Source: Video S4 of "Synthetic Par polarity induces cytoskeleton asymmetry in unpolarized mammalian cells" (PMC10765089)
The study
The authors use a designed two-component protein material to cluster a chosen protein at the surface of cultured cells from the outside, as a tool for studying cell polarity. One component, B(c)-GFP, binds a transmembrane construct carrying anti-GFP nanobodies (GBP-TM-GBP); the second, A(d), links it into flat hexagonal arrays.

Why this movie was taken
It is part of the basic description of the arrays. It appears to match Figure 1E, where mouse NIH/3T3 fibroblasts stably express GBP-TM-GBP and GFP-aPKC. Arrays are assembled first, then trypsin is added during imaging (label "+Trypsin") to make spread cells round up. Imaging is by oblique plane light sheet microscopy. One fluorescence channel is shown in a black-red-white colour scale; the bright spots are GFP-labelled arrays. Left panel: top view; right panel: side view of the same field. The dashed line in the side view is not explained. The printed clock runs from 0 to 633 s. Scale bar: 10 µm in Figure 1E, not stated for the movie.

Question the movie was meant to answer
What happens to cell shape and to the distribution of arrays over the cell surface after trypsin is added, and how quickly?

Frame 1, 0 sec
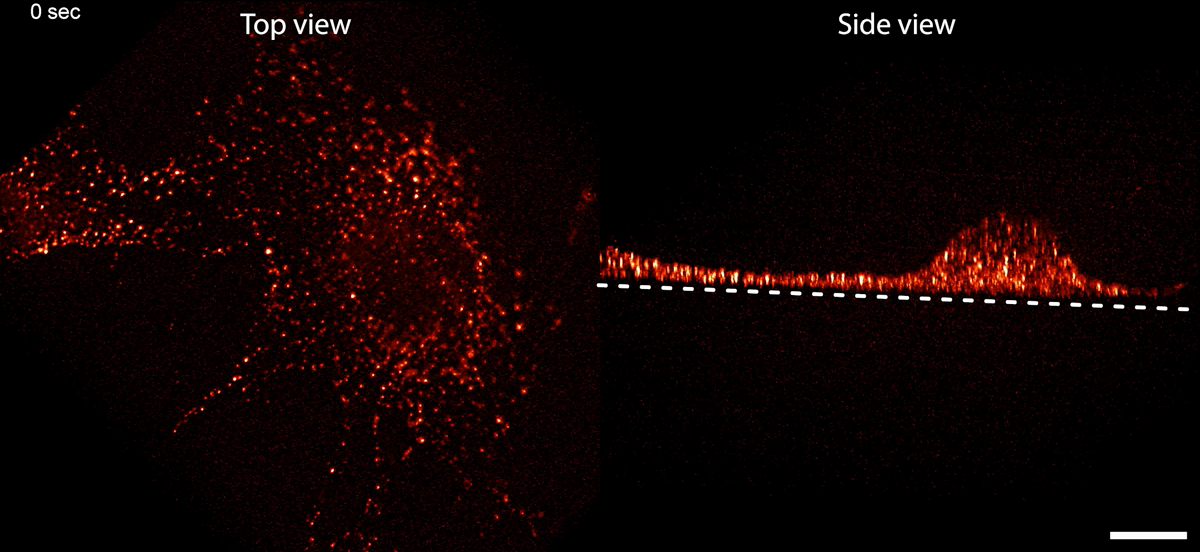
A well-spread fibroblast carries protein arrays built onto its outer surface. B(c)-GFP binds the outer anti-GFP nanobody of GBP-TM-GBP and A(d) links it into a flat lattice, so each array gathers many transmembrane anchors; the inner nanobodies can capture GFP-aPKC beneath it. The spots may therefore combine GFP from both sides of the membrane.

Fibroblasts normally stay flat because integrins grip the matrix and resist the pull of cortical and stress-fibre actomyosin. Trypsin cuts those attachments, so contraction and membrane tension should then pull the cell round. The experiment asks where surface-anchored arrays go when their membrane is rearranged that way.

No trypsin label is present yet, and the cell is still adherent: it rises to a dome, probably over the nucleus, and thins into a low sheet close to the dashed line, probably the coverslip. Narrow processes reach outward, and a second arrayed region at the field edge may be a neighbouring cell. Arrays are separate and scattered over dome, sheet and processes, with no single cap, so clustering is local and the cell is not polarised by it. The side view appears to be a projection, so spots within the dome need not be internalised.

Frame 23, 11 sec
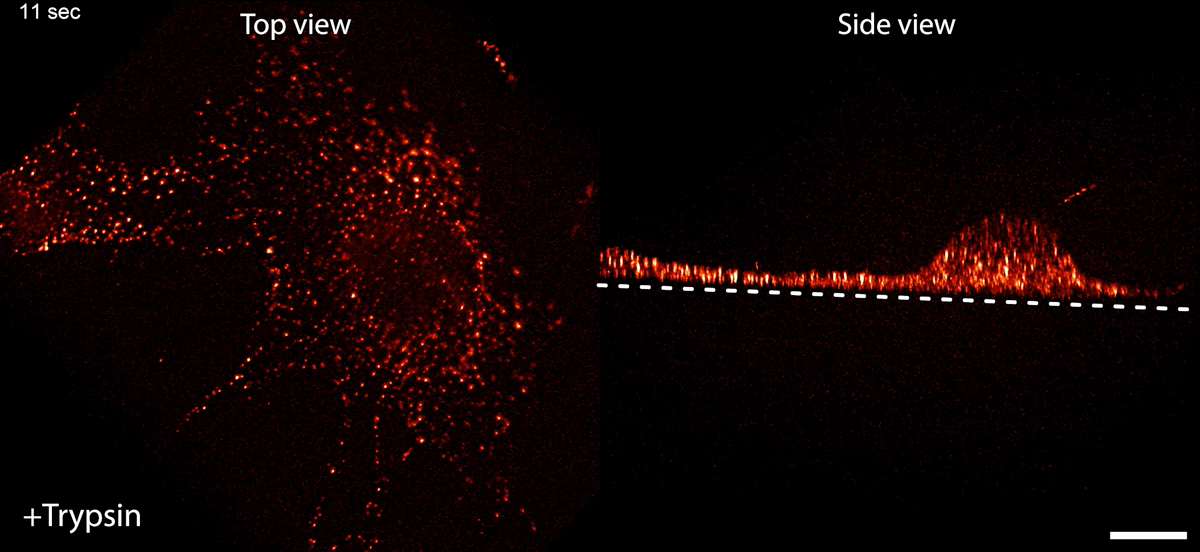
Trypsin has now been present for about ten seconds, but the fibroblast's adhesions still hold: the dome keeps its height, the flat sheet stays close to the dashed line, and the narrow processes remain extended. Trypsin must first reach and cut enough integrin-matrix links, including those beneath the cell, before the remaining ones can no longer resist contraction. This lag probably reflects that wait; the label comes on while the clock still reads 0, so the clock starts at about the moment of addition. One process may have shifted very slightly toward the body, too little to call retraction.

Most arrays can be matched one to one, still scattered in nearly the same pattern. Over about ten seconds they therefore barely wander, consistent with large lattices held by many membrane anchors and diffusing slowly. Nor has trypsin visibly stripped them off.

The short row of spots above the cell has no visible connection to it; it is probably one drifting particle caught repeatedly during the scan, not a new protrusion.

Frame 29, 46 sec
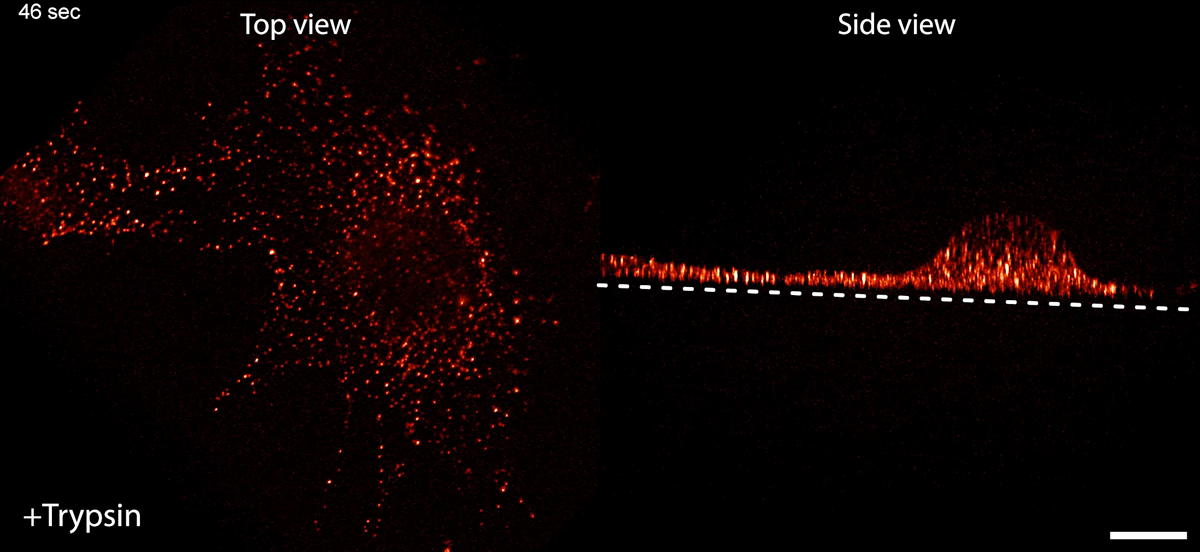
The fibroblast starts to let go at its edge: one narrow process shortens steadily toward the body, about 5-6 µm in 35 s if the scale bar is 10 µm, so the slight shift suspected at 11 s was probably its onset. A thin process has few adhesions and is easily reached by trypsin, so its tip probably fails first and tension in cortex and membrane draws it in. The gradual movement suggests links giving way in succession or viscous drag, rather than one elastic snap.

The process's arrays travel inward and crowd into a shorter row, as expected if they ride on the retracting membrane.

Elsewhere, most adhesions still hold. The other processes give up only 1-2 µm at their tips, the dome has not risen, and arrays over the body largely keep their pattern, with no cap. A thin break in the side-view sheet may mark separation from the probable neighbour, but it could simply reflect sparse arrays there.

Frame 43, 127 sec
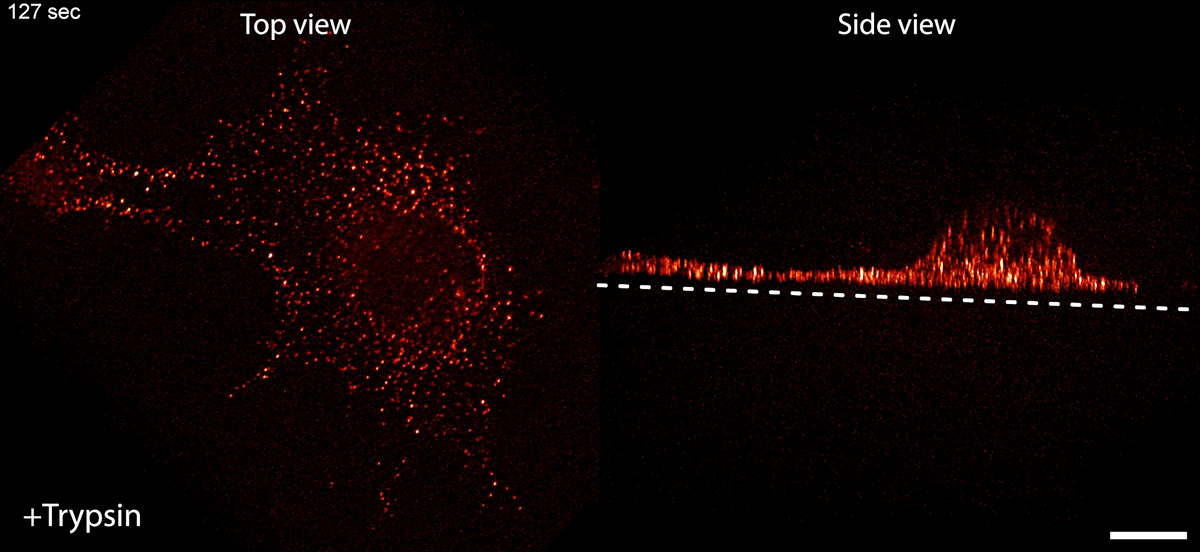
The fibroblast's release spreads from single tips to much of its margin, while many adhesions still hold. Several edges withdraw by a few micrometres or less, and one thin process is nearly gone from its former track by about 98 s. The bridge to the probable neighbour narrows gradually, its scattered arrays gathering into two rows along the edges. Its inward-curving sides are what contractile tension produces in membrane pulled between remaining anchor points; trypsin is probably removing the anchors along its flanks.

The dome rises only slightly, perhaps 1 µm, and its flank toward the bridge steepens a little. That would fit peripheral cytoplasm beginning to move inward, but full rounding has not begun.

Arrays remain separate and spread over the body, with no cap, crowding only where the cell outline narrows. This supports passive transport with the membrane. The side-view break at 46 s has filled in, so it was probably sparse arrays rather than separation.

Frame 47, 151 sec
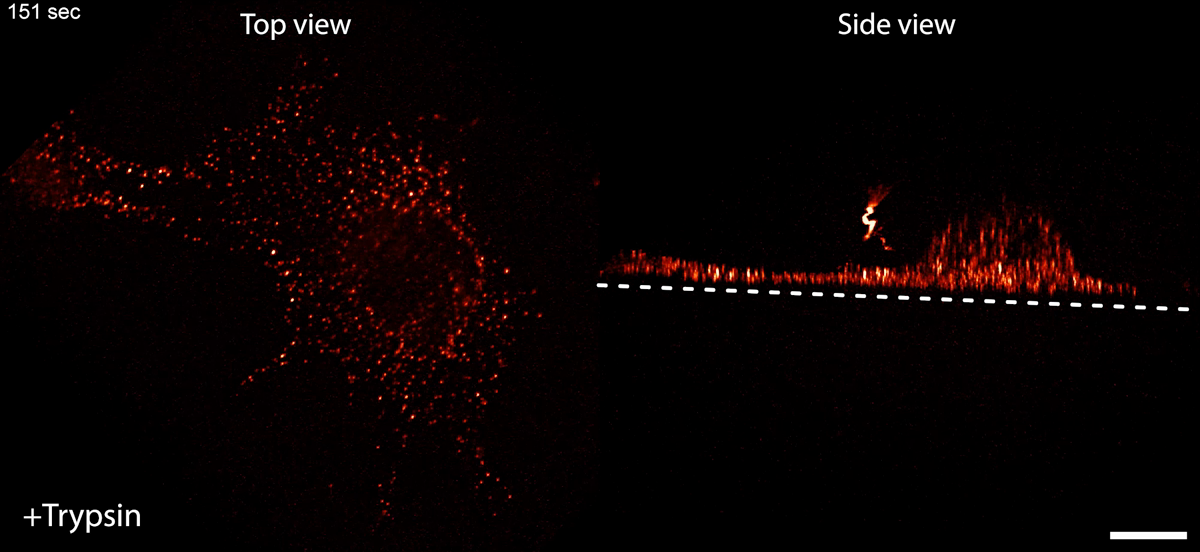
The fibroblast continues its slow, piecemeal release, with most adhesions still carrying the load. The short process below the bridge draws in by roughly 2 µm over 24 s (if the bar is 10 µm), and its arrays crowd toward the base, as expected if they ride on shortening membrane. The tip of the longest lower process pulls back by a similar 2 µm, so a second anchor point is giving way. The bridge remains connected, its array rows still tracing the inward-curved edges, so its end anchors have not failed.

The dome gains no clear height and its flank steepens only marginally. Contraction is therefore being spent at weak points on the margin, while surviving adhesions probably keep the body flattened.

Most arrays over the body keep their relative positions, with no cap. Their apparent dimming coincides with a darker background, so it probably reflects display rescaling rather than trypsin stripping them. The intense zigzag above the cell appears abruptly and unattached, most likely another drifting particle smeared during the scan, not a bleb.

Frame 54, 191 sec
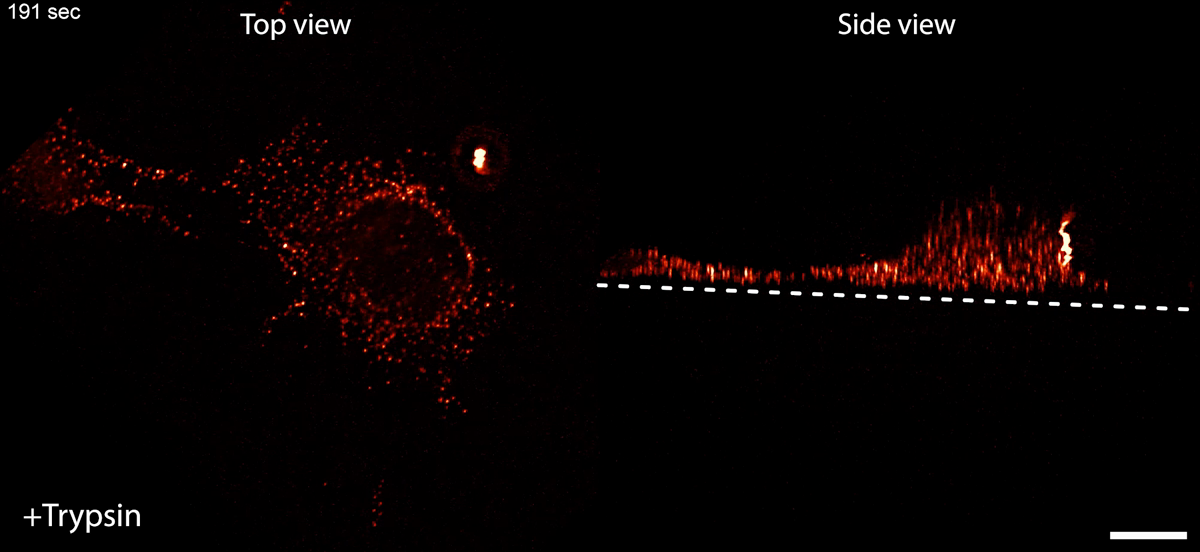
The fibroblast now shifts from local edge release to rounding of the whole body. The longest lower process shortens steadily, by about 12 µm in 40 s if the bar is 10 µm, roughly twice the earlier retraction rate, and the upper process and opposite flank also withdraw. Trypsin has probably cut enough adhesions that the rest, each bearing more load, fail sooner.

The dome rises only about a micrometre, but its sides steepen. Its arrays now trace a rim in the top view, as expected when membrane carrying arrays turns upright and many overlap in projection. The rim therefore need not mean active sorting, and there is still no one-sided cap.

The other lower process leaves its distal arrays almost in place while a gap opens toward the body. Its tip is probably still attached, by a retraction fibre too thin or array-poor to see, or has torn off. The bridge also becomes sparse where it joins the body, but a break is not certain.

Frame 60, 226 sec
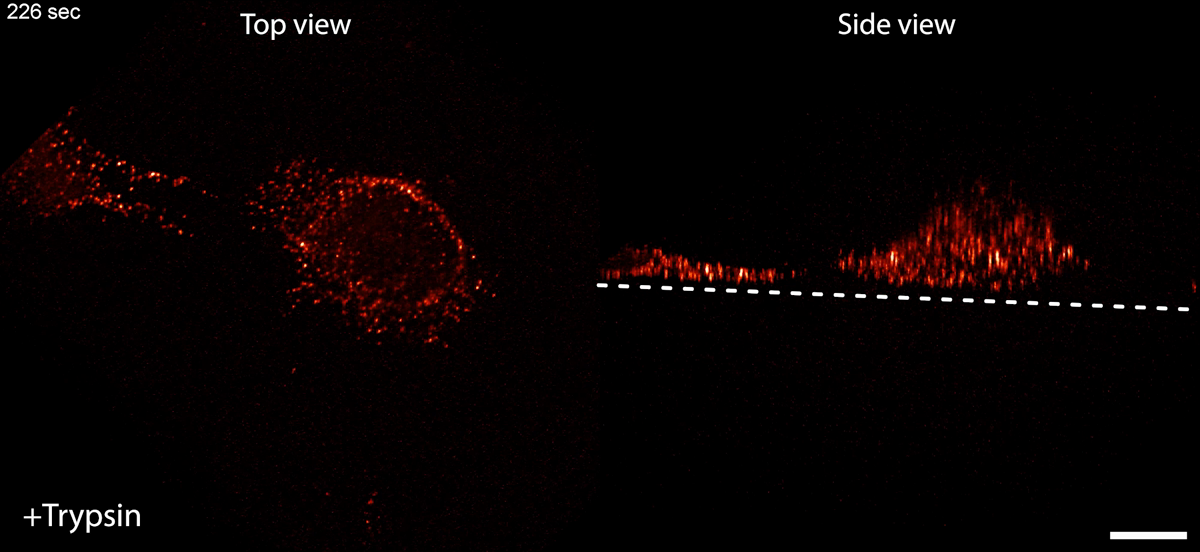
The fibroblast now rounds up along most of its margin. The longest lower process draws in by another 8 µm or so in 35 s (if the bar is 10 µm), the upper flank by about 5 µm, and the short process beside the bridge nearly disappears. The outer edges also lift from the dashed line while the middle stays close to it, so the margin is probably peeling off as its adhesions fail, with central contacts lasting longer. The peak gains less than 1 µm; rounding so far is mainly inward and upward movement of the edge.

By about 209 s the bridge shows a gap that persists: its arrays near the body withdraw while those toward the neighbour stay put. This supports a second, still-spread cell, though an array-free strand could still join them.

Arrays crowd as the outline shrinks and the rim grows more complete, without a one-sided cap, again suggesting passive carriage. The distal arrays remain behind, probably on a retraction fibre or torn-off remnant.

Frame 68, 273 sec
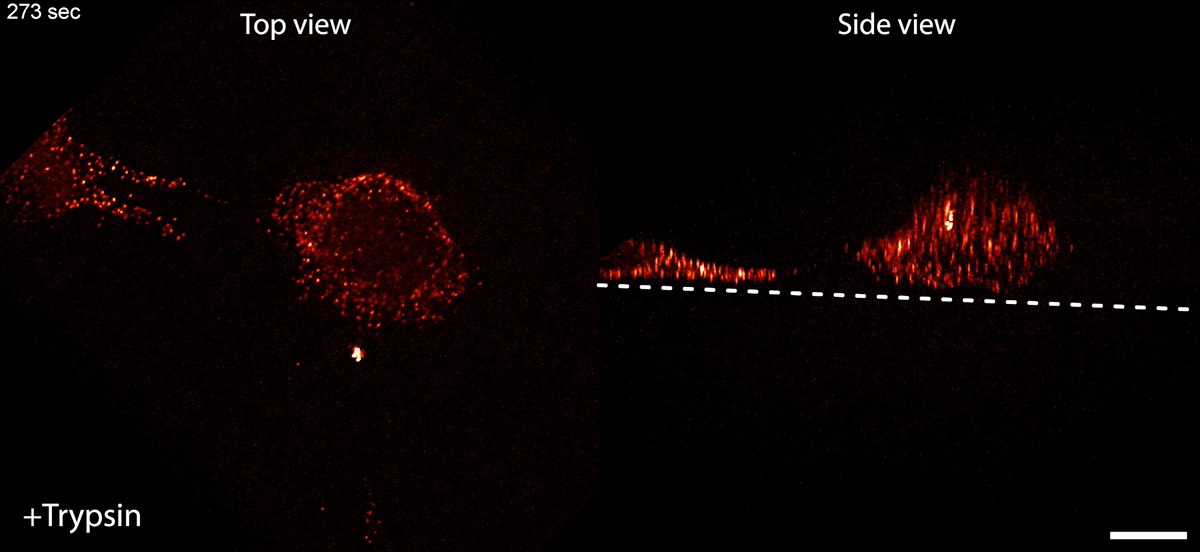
The fibroblast has used up most of its long processes and now rounds mainly upward, as a compact body. If the bar is 10 µm, its lower margin and the lobe toward the neighbour draw in by only about 2-3 µm in 47 s, but the peak gains about 2 µm, its largest rise so far. The underside curves upward and the flanks bulge above a narrower base, so peripheral contacts are probably failing while a central patch still holds close to the dashed line. Cortical tension pulling the membrane around a roughly constant volume would give this shape, because membrane and cytoplasm released at the edge must go upward.

Arrays pack more densely around the whole outline and cover the flanks from base to top, still without a cap. The intense spot that seems to sit on the body in the side view lies outside the cell from above, so it is probably another drifting particle.

The neighbour begins to respond: its body rises by nearly 1 µm while its arms stay extended, so release differs in timing between cells. Sparse, faint spots in the gap could mark a thin remaining strand, and the distal arrays still stay behind.

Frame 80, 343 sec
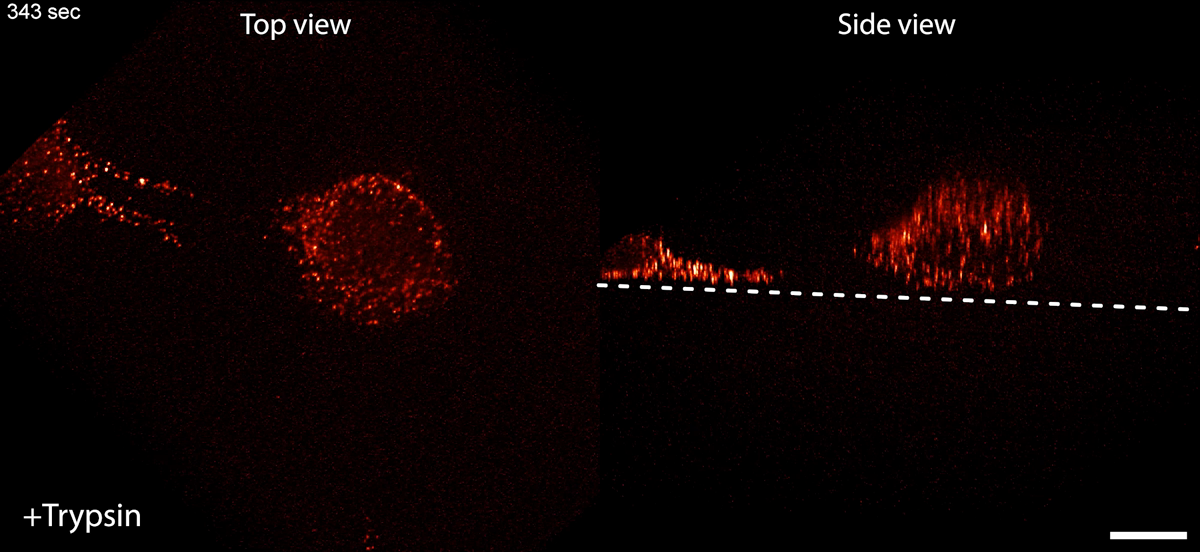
The fibroblast keeps rounding, slowly and unevenly. Its flank opposite the neighbour draws in by another 2 µm or so over 70 s (if the bar is 10 µm) and becomes nearly vertical, while the peak gains no more than about 1 µm. The lobe facing the neighbour draws in less, by about 1 µm, and the underside stays close to the dashed line, so a few remaining contacts, or slow cortical remodelling, probably now limit the rate.

Arrays still cover the flanks and underside and crowd at the rim, without a cap. They stay attached after minutes in trypsin, so the anchors and lattice resist any obvious stripping.

The neighbour goes on responding: its body rises by another 1 µm and its flank steepens. The tips of both its arms stay extended, but arrays on the upper arm slide roughly 1 µm toward its body, suggesting the same release started later.

The distal arrays retreat gradually away from the body and toward the field edge. A taut fibre pulling them inward is therefore unlikely; they probably sit on a severed remnant or another cell's process.

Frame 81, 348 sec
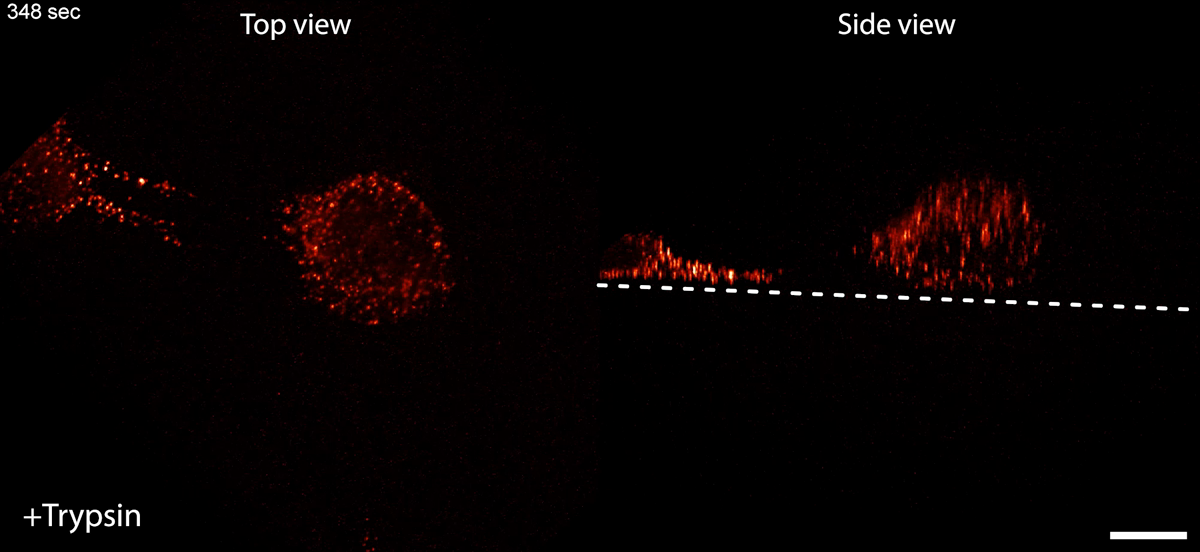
The fibroblast does not visibly change shape over these 5 s: its peak, its steep far flank, the lobe facing the neighbour and its low underside all stay in place. At the recent pace of 2-3 µm per 70 s (if the bar is 10 µm), the flank would move only about 0.2 µm in this time, so the stillness fits slow rounding and does not show that it has stopped. The neighbour also keeps its shape, with both arms extended.

Most arrays can be matched one to one, on the lobe, flanks and underside. Over seconds, therefore, they hardly wander within the membrane, even on a largely rounded cell, which supports the view that their larger rearrangement comes from the membrane carrying them. The arrays look dimmer, but the empty background and the neighbour dim at the same time, so this is probably display rescaling rather than sudden loss to trypsin.

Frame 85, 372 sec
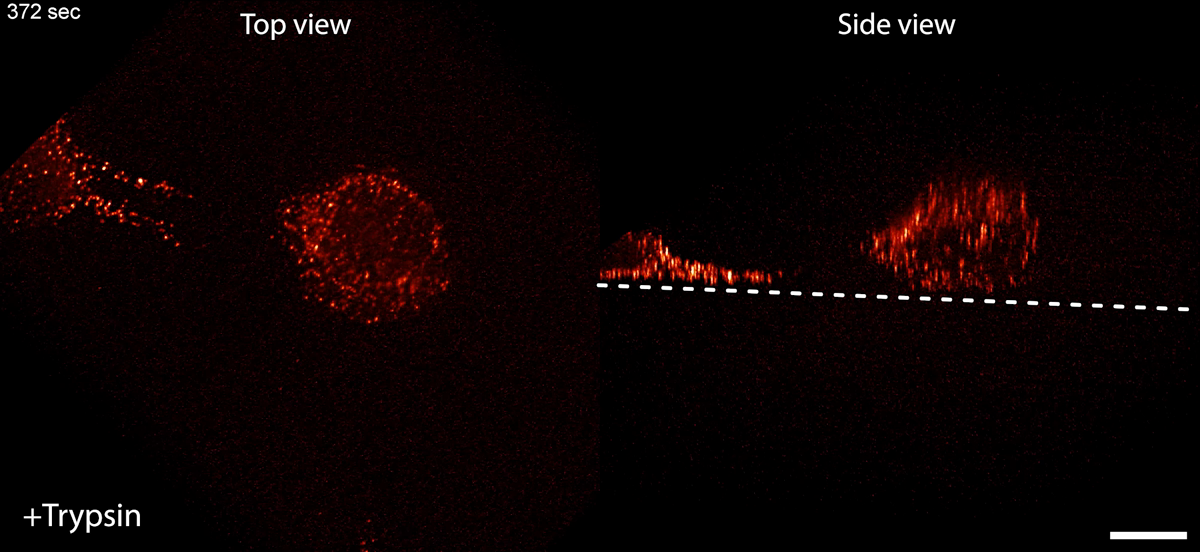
The fibroblast's outline moves at the same slow pace, but its arrays now begin to move within it. From about 360 s, arrays start to leave the rim for the sparse top of the cell, most clearly from the flank on the side of the former lower processes. The average signal over the top was slightly below that of the surrounding ring before this and is about 10% above it now. The peak and underside hold their positions, so shape change no longer seems sufficient to carry the arrays; they may be starting to ride a moving cortex. There is no one-sided cap: the balance between the far and neighbour-facing sides is unchanged.

At the neighbour-facing lobe, an isolated array just beyond the tip moves steadily toward the body, about 1 µm in 24 s if the bar is 10 µm, while the lobe's main edge barely moves. It probably rides a thin, array-poor retraction fibre being drawn back by cortical and membrane tension; random drift would be less steady. The opposite flank draws in by perhaps half a micrometre to 1 µm.

The neighbour's arms stay extended and its body changes little. The grainier background points to display rescaling, so brighter spots need not mean array growth.

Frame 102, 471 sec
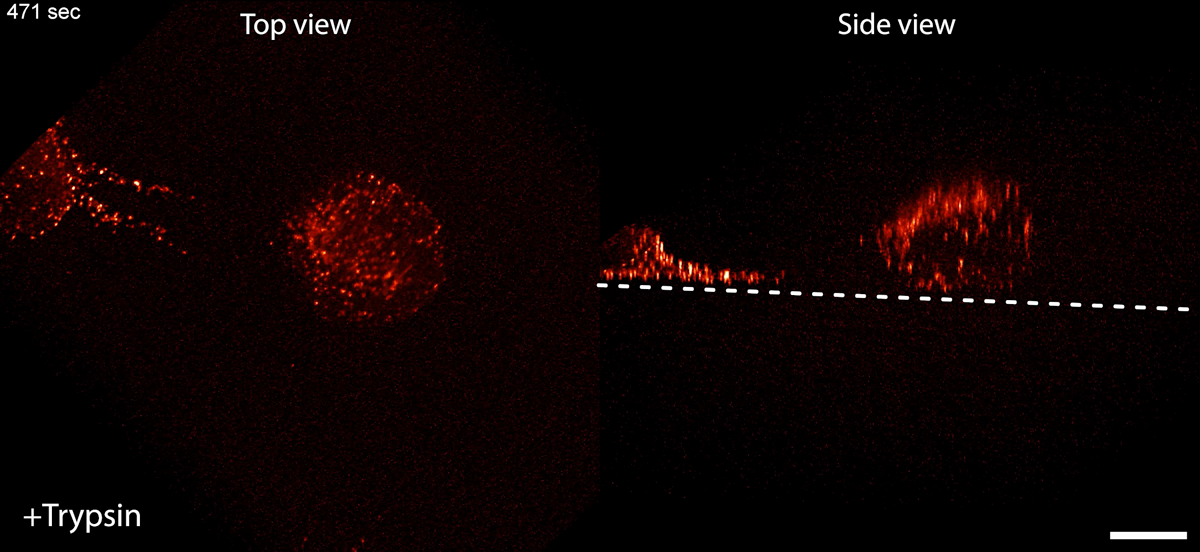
The arrays now stream upward over a cell whose shape is almost settled. The far flank and lobe draw in by only about 0.5-1 µm in 99 s (if the bar is 10 µm) and the peak holds, yet arrays leave the lower flanks all round and gather over the top. From above, the full rim gives way to an array-rich interior, with the top now about 1.6 times as bright as the surrounding ring. The gathering begins as a cap centred near the top; the far and neighbour-facing sides still hold nearly the same shares as before.

Neighbouring arrays travel together inward from opposite parts of the rim, at roughly 0.01-0.02 µm/s. Shrinkage of the outline does not explain this, and loss to trypsin alone would not move arrays. A converging flow of the actin cortex is a likely cause: on spread 3T3 fibroblasts, surface-bound beads move at the speed of the actin beneath them, about 0.05 µm/s (PMC5299216). Actin is not imaged here, however, and in detached Dictyostelium cells cortical flow leaves surface beads behind (PMC12849310). Rolling of the whole cell fits poorly, because several arrays on the underside stay put.

The lone array stays just beyond the lobe, probably on a retraction fibre. The neighbour's arm tips remain extended while its body rises a little further.

